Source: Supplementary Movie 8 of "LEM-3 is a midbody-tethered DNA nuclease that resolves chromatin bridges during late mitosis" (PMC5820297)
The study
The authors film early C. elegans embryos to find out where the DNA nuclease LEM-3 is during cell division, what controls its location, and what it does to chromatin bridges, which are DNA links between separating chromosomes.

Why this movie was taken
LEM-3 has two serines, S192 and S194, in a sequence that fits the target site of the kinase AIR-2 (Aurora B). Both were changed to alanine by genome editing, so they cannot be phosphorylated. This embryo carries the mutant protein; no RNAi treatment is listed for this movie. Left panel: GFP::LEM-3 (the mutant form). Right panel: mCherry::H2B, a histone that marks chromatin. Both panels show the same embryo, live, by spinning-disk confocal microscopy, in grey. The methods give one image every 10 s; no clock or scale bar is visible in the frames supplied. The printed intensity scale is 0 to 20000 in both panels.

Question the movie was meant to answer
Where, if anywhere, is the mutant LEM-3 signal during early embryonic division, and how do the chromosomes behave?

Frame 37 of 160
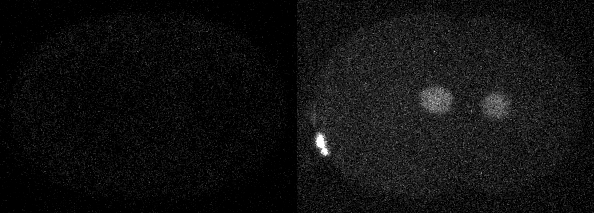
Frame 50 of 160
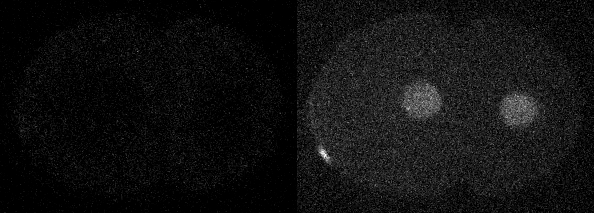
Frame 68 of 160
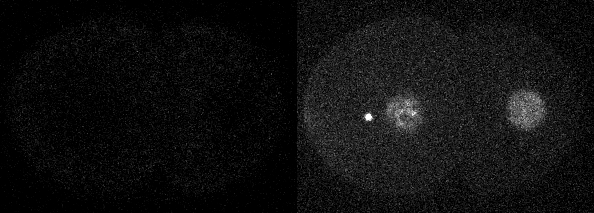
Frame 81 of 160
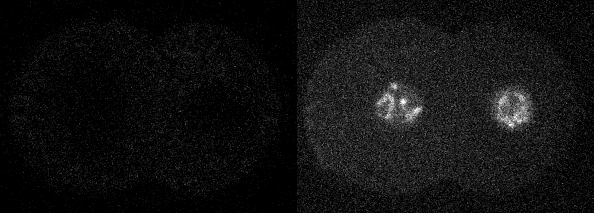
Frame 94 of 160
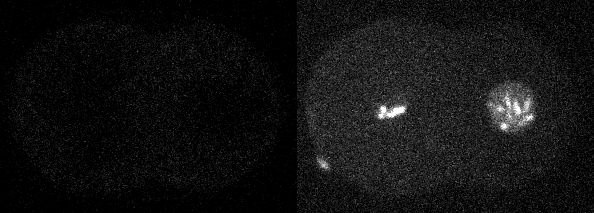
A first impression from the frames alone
Mutant LEM-3 gives no clear midbody focus in the first division but does in the next two. Seen: no definite GFP::LEM-3 focus forms between AB and P1. A distinct focus appears between ABa and ABp at frames 133-144 and a fainter one between EMS and P2 from about frame 145. Each second-round focus appears about 330 s after its sisters part, close to the delay noted for the control movie. Inference: recruitment without S192/S194 phosphorylation may be weak rather than abolished. A second AIR-2-independent route, or one that strengthens with stage or smaller midbodies, could contribute. One optical plane and a near-background signal could also create the difference.

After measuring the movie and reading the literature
Mutant LEM-3 shows better at second-round midbodies
In one filmed worm embryo, a DNA-cutting enzyme that cannot be phosphorylated at two sites was barely seen where the first two cells part but was seen at both places where the next pairs part; the paper's own figure already marks one of these spots, and no normal embryo was filmed long enough to compare.

The main limit first: no movie opened lets us compare wild-type LEM-3 in both rounds, and there are no z-stacks, no midbody marker and no AIR-2 block with this mutant. Why the mutant signal differs between divisions is therefore untested.

LEM-3 cuts DNA bridges at the midbody, the last link between dividing cells. In Movie 8 two serines of LEM-3 cannot be phosphorylated. The first reader saw no clear focus after the first division but foci after the next two.

The second-round foci are real, at 2 of 2 division planes in this one embryo: z up to 38 between ABa and ABp, and up to 14.5 between EMS and P2. Both lie between sisters, so calling them midbodies is an inference from position.

The first-round absence is also measurable. Copies of the second-round foci added to the first-round plane were recovered in all six windows; about half the EMS/P2 strength was the limit. Below it there is a faint candidate near the right place and time, contrast 5.8 with the next interior spot at 3.4. Later spots elsewhere in this movie, and spots in the nuclease-motif mutant of Movie 10, reach 6-8, so it may be noise.

Focus weakens the comparison. The P1 nucleus fades at frames 45-48, when a first focus would be due. In the second round the ABa/ABp spot shows at about 210 s, is lost, returns, and vanishes in one frame as EMS/P2 appears. The 330 s delay is therefore not a recruitment time.

The repeat is limited. Movie 9, the same mutant with DNA bridges, has first-round contrast about 13 and second-round contrasts about 23 and 16, but bridges themselves raise LEM-3 and the brightest spot lies on bridged chromatin. One printed embryo, mutant with slx-4, has an arrow only in the second round.

The paper contains the core result. Its negative is limited to 'the first cell division', it discusses 'residual midbody location', and Fig. 5e marks the ABa/ABp focus at 1320 s. Fig. 1 measures foci in the first division only. Later work calls the defect attenuation.

My reading: residual recruitment is likely (80%), a general rise from first to second round is open (40%), and a stage-specific relaxed need for the two serines is about 20%. AIR-2 independence is not shown; printed air-2 RNAi embryos lose the foci, though they also fail to divide.

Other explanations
1. Focus alone: an equal first midbody lay outside the plane (about 35%). For: P1 nucleus fades at frames 45-48; foci appear and vanish in single frames; single plane assumed. Against: both nuclei are in focus through most of frames 49-64 with no focus, while wild-type YFP in Movie 1 stays above 20 for about 35 frames. In-focus nuclei do not prove the midbody was in the plane.
2. A second route that strengthens with stage (about 20%, compatible with residual recruitment). For: order in 2 of 2 embryos without capg-1 RNAi. Against: no wild-type ratio. 'AIR-2-independent' is untested: printed air-2 RNAi abolishes foci but also stops division (Supp. Fig. 4), and the authors do not exclude other AIR-2 sites.
3. Smaller or denser later midbodies concentrate the same protein (about 25%). Untested, no marker.
4. An unseen DNA bridge in the second round (about 7%). Against: H2B separates cleanly in both cells.
5. Detector or display artefact for the ABa/ABp and EMS/P2 foci (under 3%). Against: they last 12 and about 16 frames and are not at the hot pixels. For the first-round candidate, chance noise is a live rival (about 40%).

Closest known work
PMC5820297 (source, opened): nearest; plots this pattern with arrows and discusses residual location. Left as new: only a measured first-round limit, the EMS/P2 focus, and the focus caveat.
PMC11975286 (opened, selected passages): the phosphosite mutation 'largely attenuates' midbody location; LEM-3 lacking the whole unstructured region works normally; ANKLE1 location does not depend on Aurora B. No comparison between rounds in the passages read.
PMC10131833 (opened, selected passages): human ANKLE1 reaches the midbody with Aurora B inhibited. Different species, no stage effect in the passages read.
PMC13743039 (opened, selected passages): S192A S194A resembles lem-3 loss in neuron sister cells, which speaks against residual recruitment being sufficient later.
PMC8160109 (opened, selected passages): review, mutation 'diminished' midbody location.
PMC6983721 (abstract only): cytokinesis varies by stage in worm embryos; LEM-3 not in the abstract.

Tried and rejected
Single-frame peak search: mostly edge and noise peaks, and a hot pixel cluster, then removed. Absolute comparison between movies: tags, black level and treatment differ. Wild-type second-round value from Movies 1, 2 or 5: they end too early. 330 s as a recruitment delay: rejected. Calling the first-round spot certain: rejected, because later control boxes and Movie 10 reach the same contrast. Movie 9 as a clean repeat: rejected, bridges confound it.

